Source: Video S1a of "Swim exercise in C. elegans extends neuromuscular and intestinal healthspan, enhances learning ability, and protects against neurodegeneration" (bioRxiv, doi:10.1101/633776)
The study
The authors put young adult C. elegans through repeated 90 min activity sessions over the first four days of adulthood, then measure muscle, gut and nervous system function as the animals age.

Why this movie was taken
To separate the effect of being in liquid from the effect of how the animals move, the authors built microfluidic chambers of different heights, all filled with M9 buffer. This movie shows wild-type (N2) hermaphrodites on day 2 of adulthood in the large-height chamber (about 300 µm, taller than the worm's diameter). A companion movie shows the small-height control chamber (30 µm at this age). Single panel, greyscale, no fluorescent marker, taken with a camera on a macro zoom lens; worms are dark and the chamber outline is a thin dark line. The paper does not explain the printed "5". Recorded at 20 frames per second; the file may repeat frames, and its playback speed relative to real time is not stated. No clock or scale bar.

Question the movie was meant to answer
How do the worms move in buffer in a chamber of this height?

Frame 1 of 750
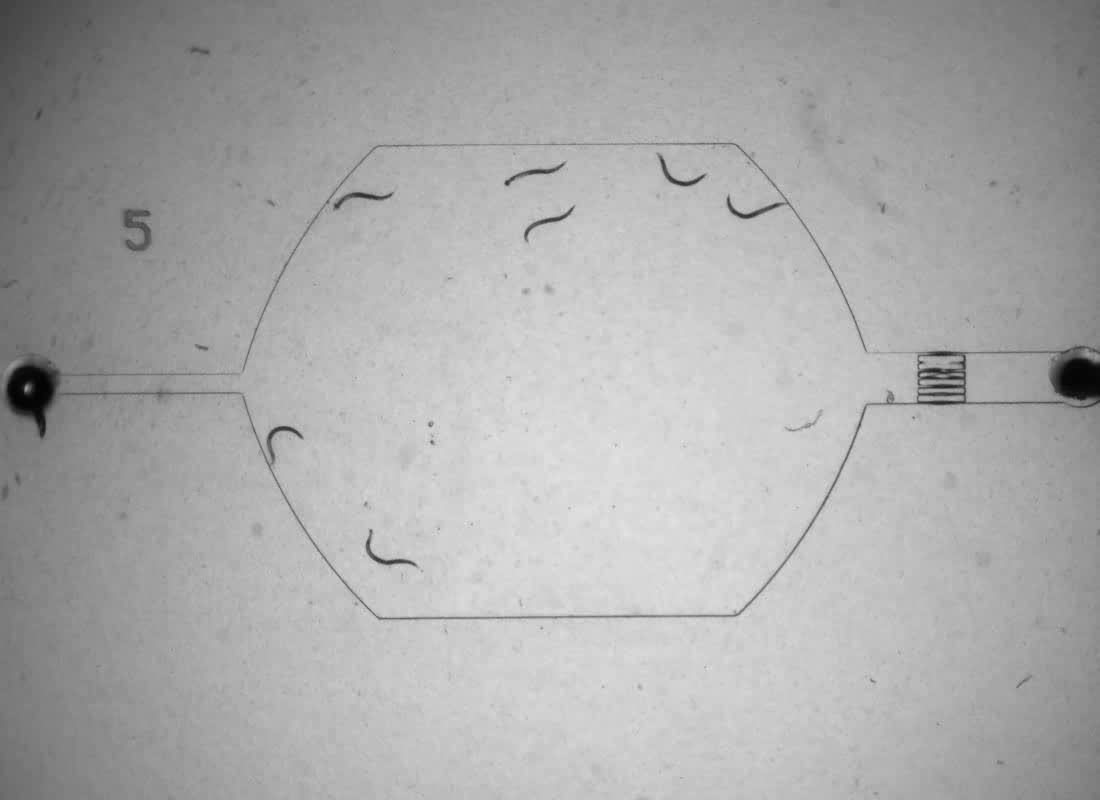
Seven adult hermaphrodites are suspended in M9 inside a chamber about 300 µm tall, several times the body diameter of a day-2 adult, so roof and floor should not grip them as a shallow chamber would. Each worm is a pressurised tube whose cuticle resists bending by dorsal and ventral body-wall muscle. In other work, cholinergic motor neurons excite muscle on one side while GABAergic neurons relax the opposite side, and stretch feedback along the body helps pass each bend from head to tail. That feedback makes gait depend on mechanical load: high resistance gives slow, short-wavelength crawling, whereas free liquid gives fast, long-wavelength swimming at roughly 1.5–2 bends per second. The movie asks which gait this height permits, holding the fluid constant against the 30 µm chamber.

The animals already hold swimming-like postures: several are bent into a single C or open hook, and the others form a shallow S, with fewer bends than the tighter sinusoid typical of crawling. Their differing shapes suggest that each runs its own cycle, unsynchronised with its neighbours. One still cannot establish beating or its rate. The thin, pale curl near the wider channel is probably a larva or debris rather than an eighth adult.

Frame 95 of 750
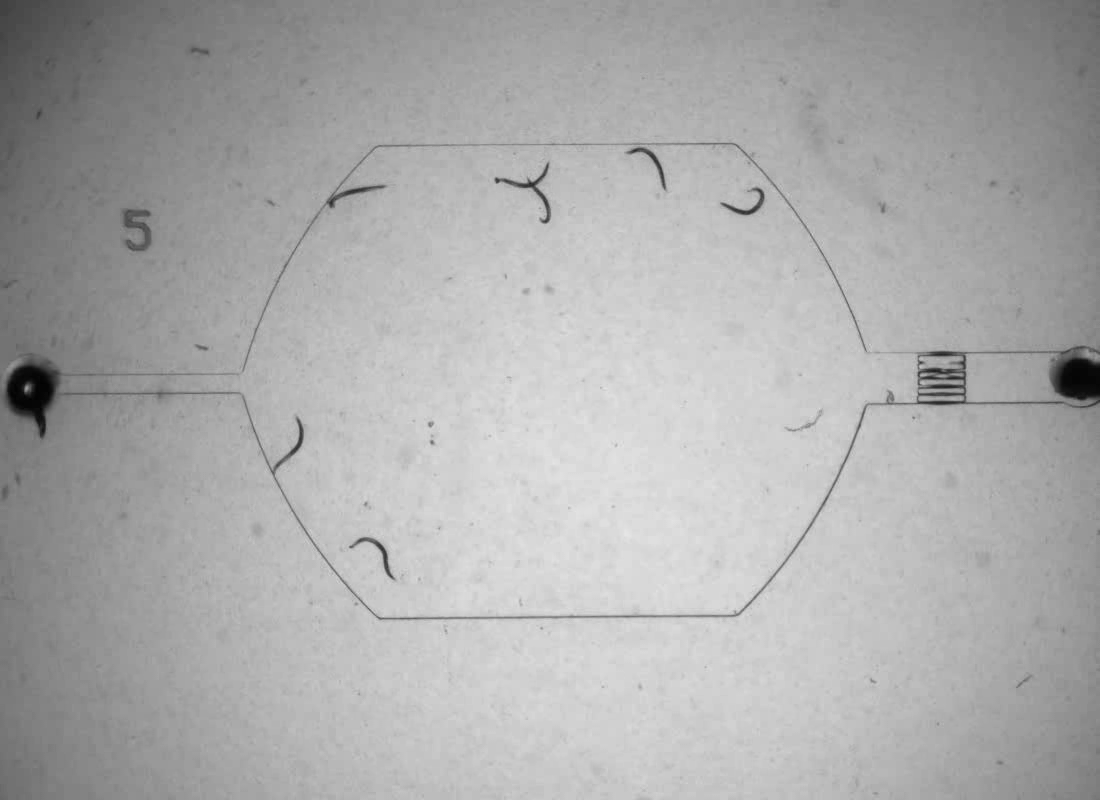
The adults are swimming: body-wall muscle on the two sides is alternately shortening, so all seven reverse their curvature, typically once every 17–28 frames. Repeats in the image sequence suggest that 20 frames per second were stretched to 25; if so, this is about 0.9–1.5 full cycles per second. The lowest worm goes from an open hook to an arch bent the other way. Each adult moves less than half a body length, as expected of swimmers that slip heavily in open fluid.

Two worms bend much further. The middle worm of the top group almost closes into a ring, reopens, closes again for about 20 frames (roughly one ordinary cycle), then straightens and crosses its neighbour. The worm by the upper wall, toward the wider channel, hooks deeply three times, the last into a closed hairpin. Sustained one-sided contraction is probably responsible, as turns or curling.

The neighbour's dark-tipped end moves little while its body bends; it carries a small knob, probably debris. The pale curl has not moved, favouring debris or an inactive animal.

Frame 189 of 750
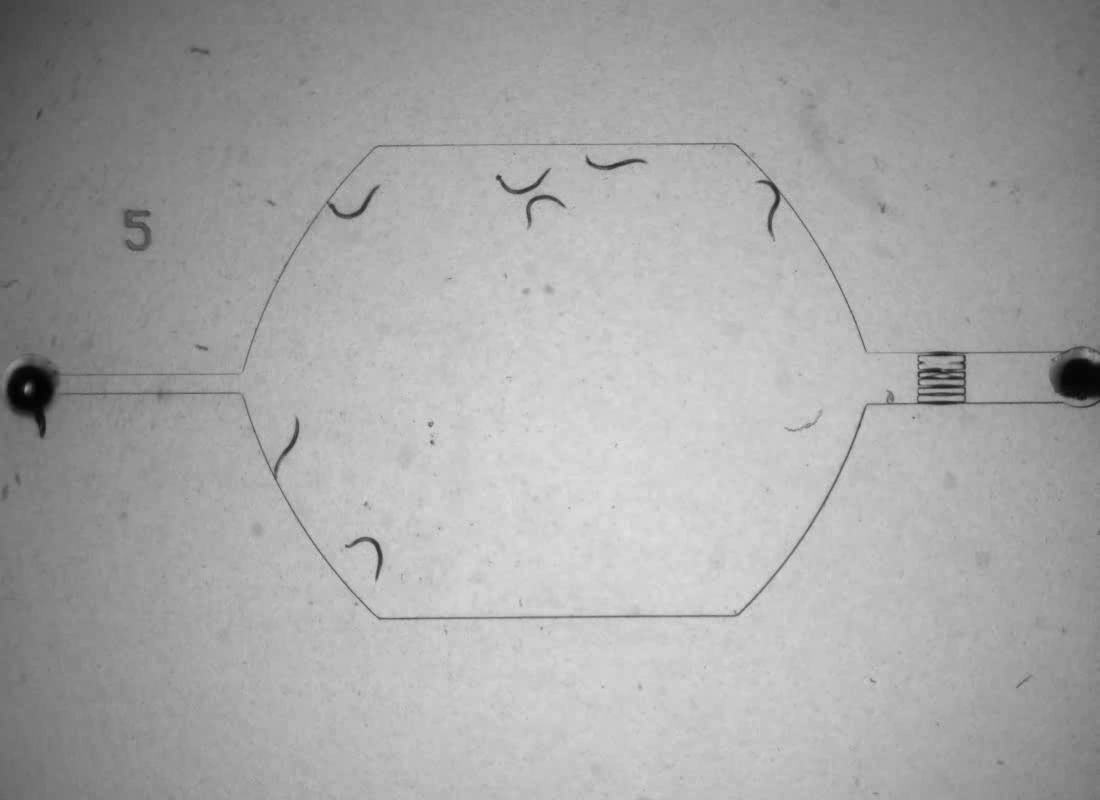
All seven adults keep swimming, with no lasting stop. Their motor circuits still alternate dorsal and ventral contraction, as in the lowest worm, which passes from an arch through a nearly straight posture to the opposite curve and back. Curvature travels along each freely bending body with only about half to two-thirds of a wave present at once, hence the single C or shallow S. That fits the low-load swimming gait.

The middle worm coils again, more tightly, and stays coiled for about 40 frames, over two ordinary cycles, before opening through a hook. The worm by the upper wall, toward the wider channel, closes into a near-ring four times, once every 25 frames or so, straightening between. So curling takes two forms here: a prolonged hold, and an exaggerated bend recurring rhythmically. Curling into an O or 6 is known in swimming *C. elegans* (PMC4102393).

The top-wall worm travels about half a body length along the wall. The dark-tipped end drifts slightly, so carried debris now seems as likely as a snag. The adults remain around the chamber's edge, perhaps through wall effects or loading.

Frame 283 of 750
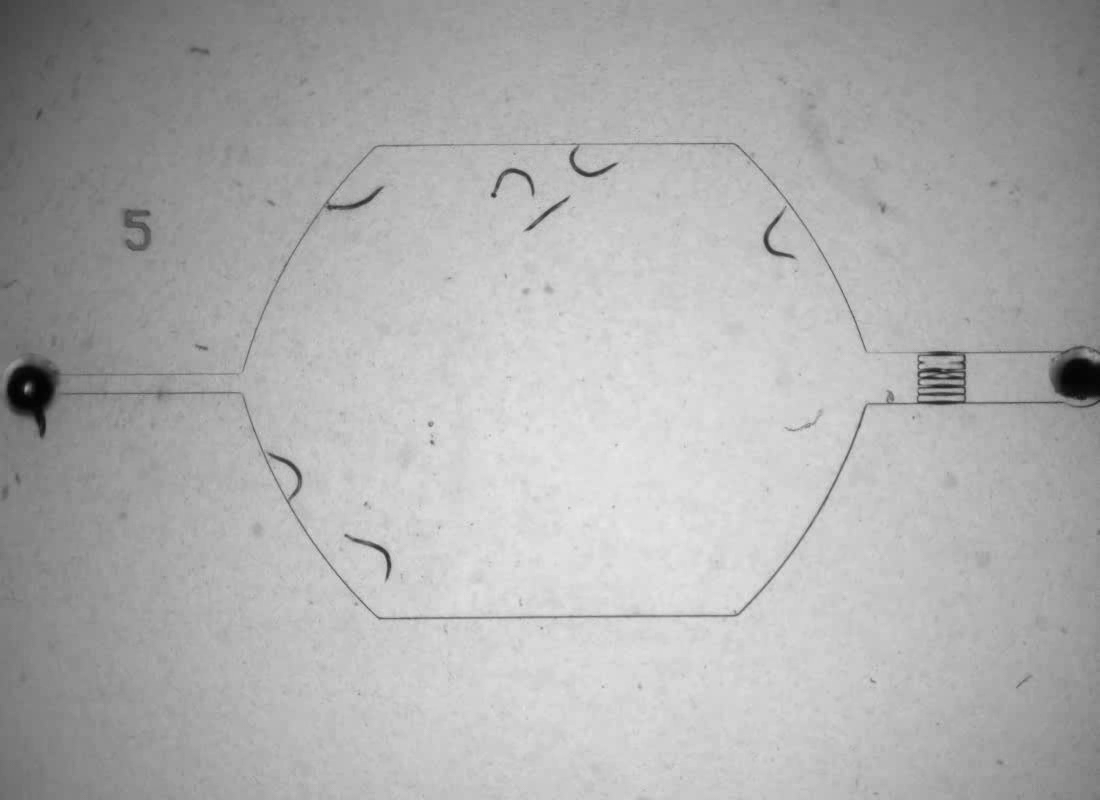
All seven adults are still swimming. The worm by the upper wall, toward the wider channel, deepens its recurrent curl into a tight closed loop for nearly 20 frames, about one ordinary cycle. It then straightens, and later holds an open C for about 20 frames before reversing. Its contractions are therefore lingering on one side, but recovery each time argues for transient motor output rather than lasting paralysis.

The earlier middle curler now bends into deep Cs without closing, at a steady cycle of about 20 frames, so one animal can move between curling and regular beating. The dark-tipped worm briefly brings its two ends almost together, so very deep bending is within the reach of several worms.

The dark-tipped end still moves little while the free body reverses curvature. The worm on the opposite upper wall keeps one end almost fixed against the boundary while the rest bends, probably through contact or adhesion. Such holding limits travel without stopping the rhythm, so displacement alone would underestimate muscle activity. The top-wall worm, free of any hold, gains about another third of a body length along the wall.

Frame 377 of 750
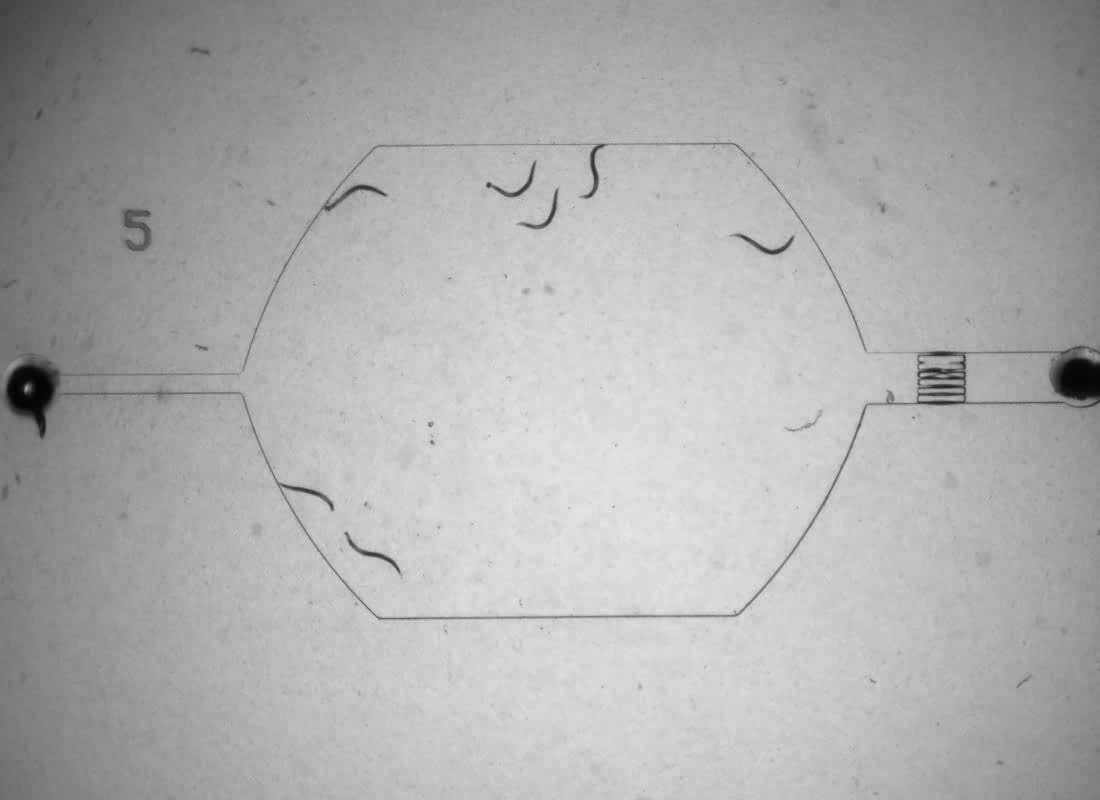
All seven adults keep swimming, and two interrupt it with a coil. The worm toward the wider channel closes into a loop for about 20 frames, then reopens with its long axis turned from roughly along the wall to pointing across the chamber, and ends up further from the wall. Afterwards it returns to alternating arches and shallow S shapes. This favours a reorienting turn driven by strong one-sided body-wall contraction. The top-wall worm also tightens, after a first near-closure, into a coil held for about 30 frames, well over one ordinary cycle, then recovers to an S with little net change in axis; not every coil visibly redirects its owner.

In that second coil the body crosses over itself, ends projecting past the loop. The tall chamber leaves ample room for this, but crossing alone does not prove that the height is needed.

The side-wall worm still bends about its held end, and the dark-tipped end shifts little. Meanwhile, the lower wall-hugging worm moves inward by nearly half a body length without coiling, so ordinary swimming strokes can also carry and rotate an animal.

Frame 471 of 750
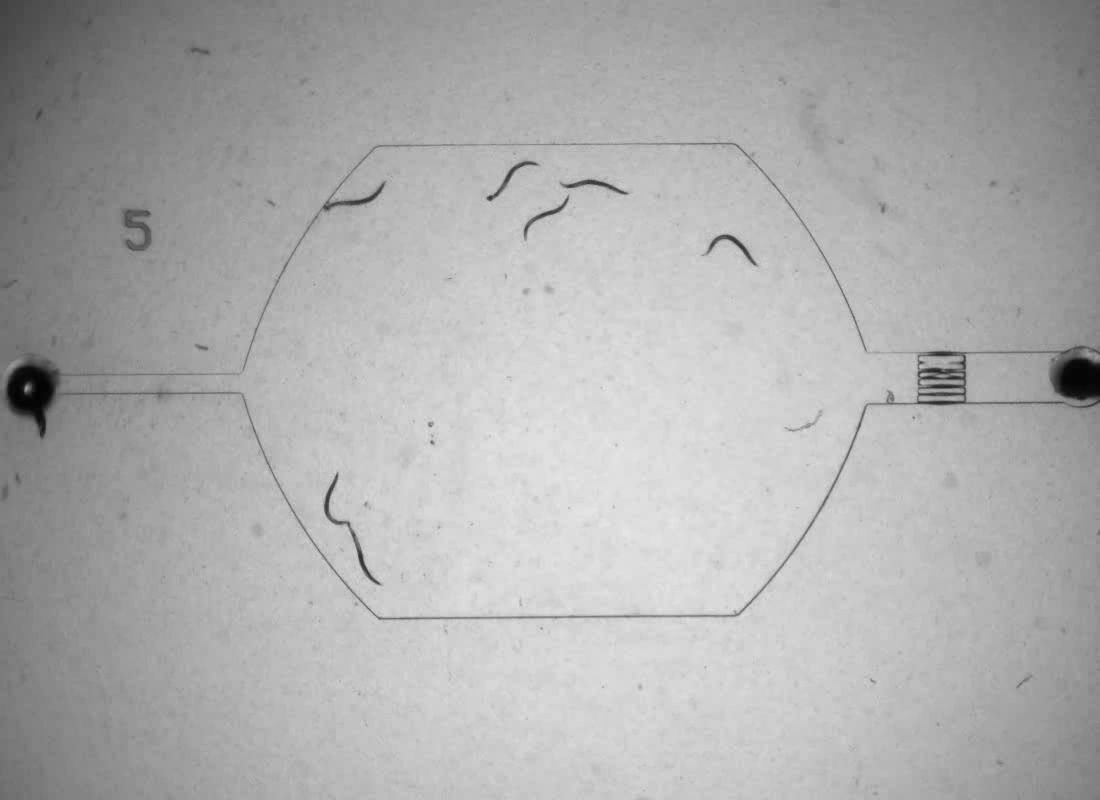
All seven adults keep swimming, and the worm at the top wall coils twice, for about 25 and then 20 frames, with an opening between. Its one-sided contraction closes it into a small loop; the body then extends almost straight, hooks again and tightens into a complete ring. After the first coil its long axis still points roughly across the wall, but after the second it lies nearly along it. So one animal's coils can reorient it or not, and this pair is probably a bout of repeated strong bending rather than one clean turn.

The worm toward the wider channel, now free of deep curls, alternates C bends and shallow S shapes and travels half a body length inward. Regular alternation with a travelling wave thus yields slow progress where its curling yielded little directed travel. The dark-tipped end drifts slightly away from the top wall, as expected if it carries debris. The side-wall worm remains held.

Late in the interval the two lowest worms meet by their thin tips. The lower one already carried a small dark knob on that tip, and the contact then persists as both bend, suggesting that sticky debris holds them.

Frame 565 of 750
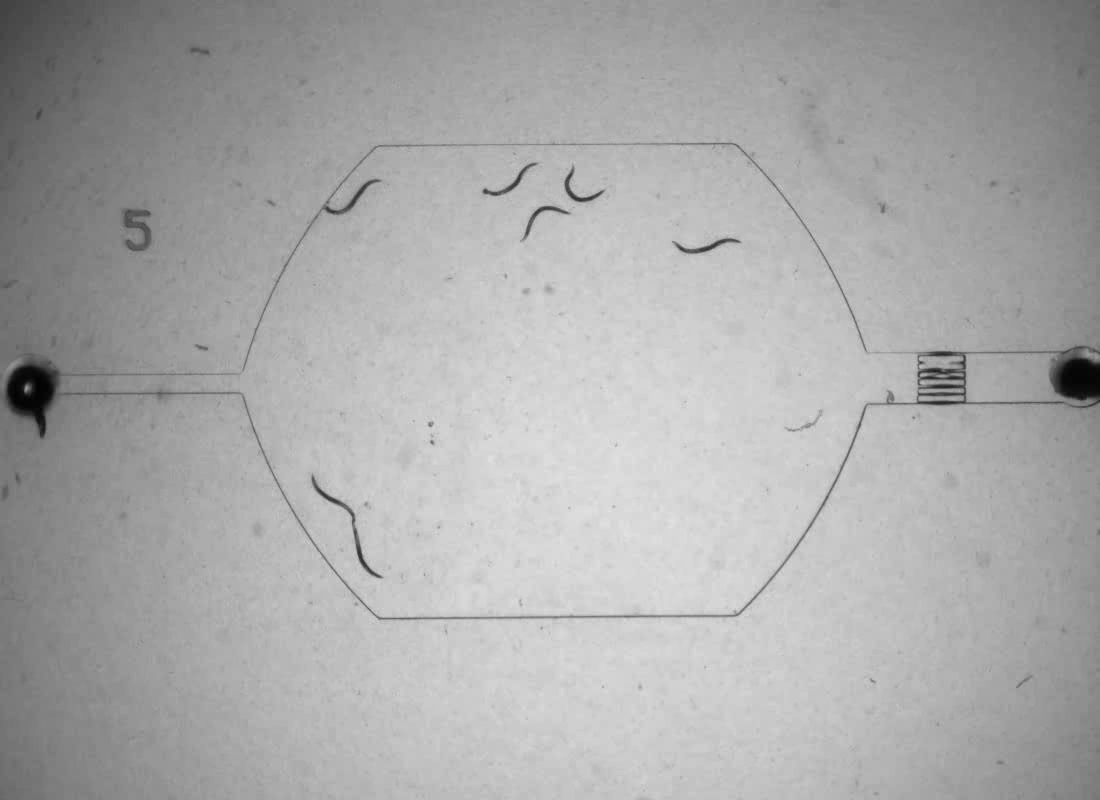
All seven adults are still swimming, with body-wall muscles alternating between the two sides. The worm that coiled twice near the top wall closes into one more ring early in this interval, for less than ten frames, then returns to bending. From there it makes a deep hook each cycle without closing, so the strong bend is graded: it can stop at a hook or go on to a ring. The worm toward the wider channel alternates arches and shallow S shapes and drifts about a third of a body length further inward.

The two lowest worms stay in contact tip to tip throughout, even as their junction folds into a sharp kink and straightens again. A chance overlap at different depths is therefore unlikely; they are probably stuck together. Their contact stops neither from bending, and each still completes a cycle about every 20–23 frames. The dark-tipped end shifts only slightly and the side-wall worm's end stays put, so local attachment limits travel more than it limits the bending rhythm.

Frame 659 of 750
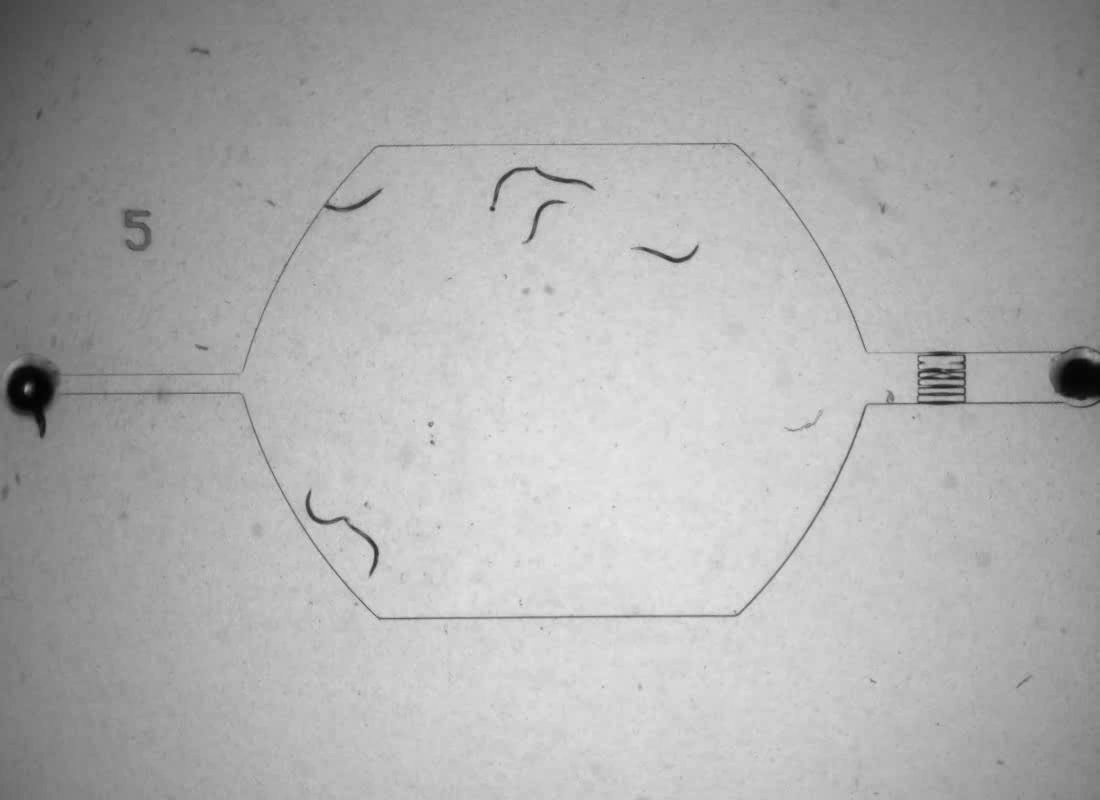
All seven adults keep swimming, and none closes into a coil, although two near the top make repeated deep hooks, so full coiling remains an intermittent interruption of alternating contractions. The freely moving worm that began near the wider channel passes through straight, hooked and shallow S postures and gains roughly half a body length inward, continuing its slow net travel.

The two lowest worms remain joined tip to tip while each bends strongly, at one point into two arcs meeting at a sharp kink. This unbroken hold supports physical attachment, perhaps through debris or sticky material. Near the top, by contrast, the middle worm meets its neighbour and separates again, cycle after cycle; that neighbour also touches the dark-tipped worm. These encounters visibly interrupt no one's bending, suggesting that brief touch here does not trigger lasting quiescence. Nor do the three share one beat: the dark-tipped worm cycles about every 16–17 frames, the middle worm every 18 and the neighbour every 20. Each rhythm probably remains its own despite the contact.

The dark-tipped end shifts further from the top wall, as expected of carried debris rather than a fixed snag.

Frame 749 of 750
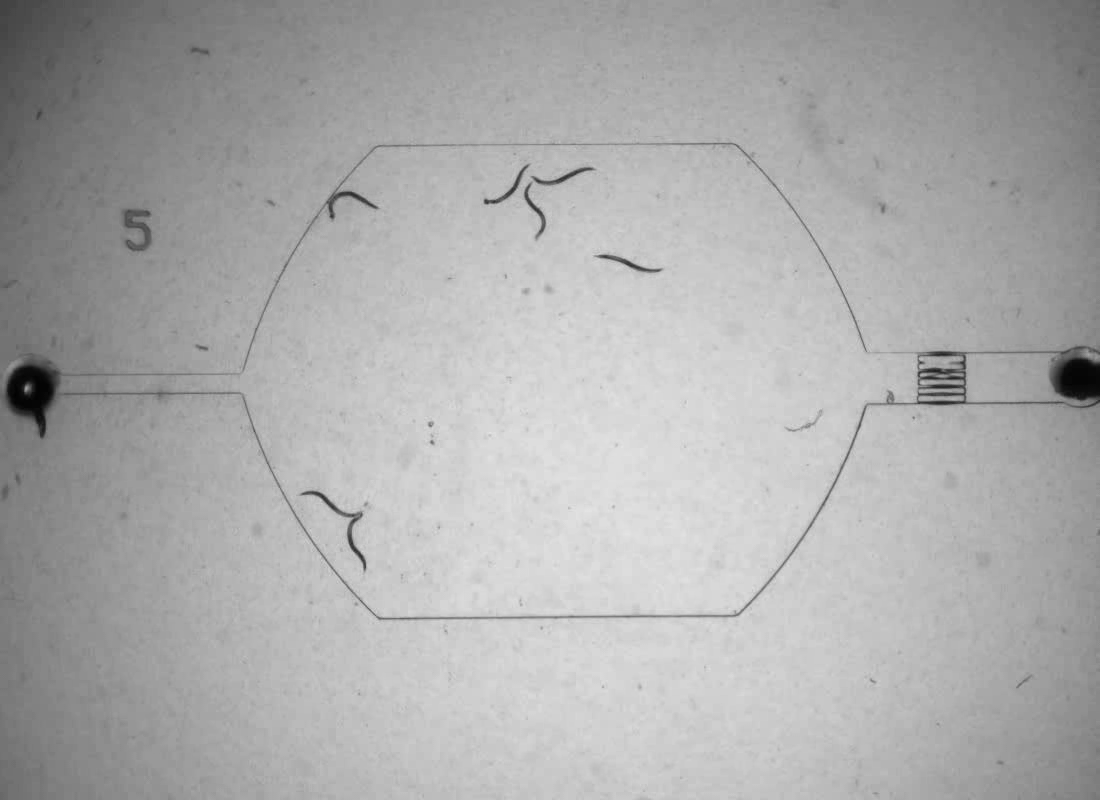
All seven adults are still swimming as the movie ends, and coiling returns in the middle worm of the top group. It deepens from a shallow S to a C, closes into a small loop with one end projecting, holds this for about 40 frames, roughly two of its ordinary cycles, then reopens into an S. Strong one-sided contraction probably outlasts its usual turn in the alternating rhythm, then yields to it. The worm's long axis changes only modestly, so this coil reorients it little. Its top-wall neighbour also makes a deep hook but recovers without closing.

The freely swimming worm gains roughly another half body length. The two lowest worms stay joined despite repeated changes of shape, supporting attachment, and the side-wall worm still bends about its held end.

Overall, this height permits sustained whole-body bending in a swimming-like gait, with intermittent coils and slow net travel. Cycles of about 17–28 frames, or 0.9–1.5 per second if the file plays in real time, persist to the end. There is no obvious fatigue or quiescence, but muscle effort cannot be read from movement alone.

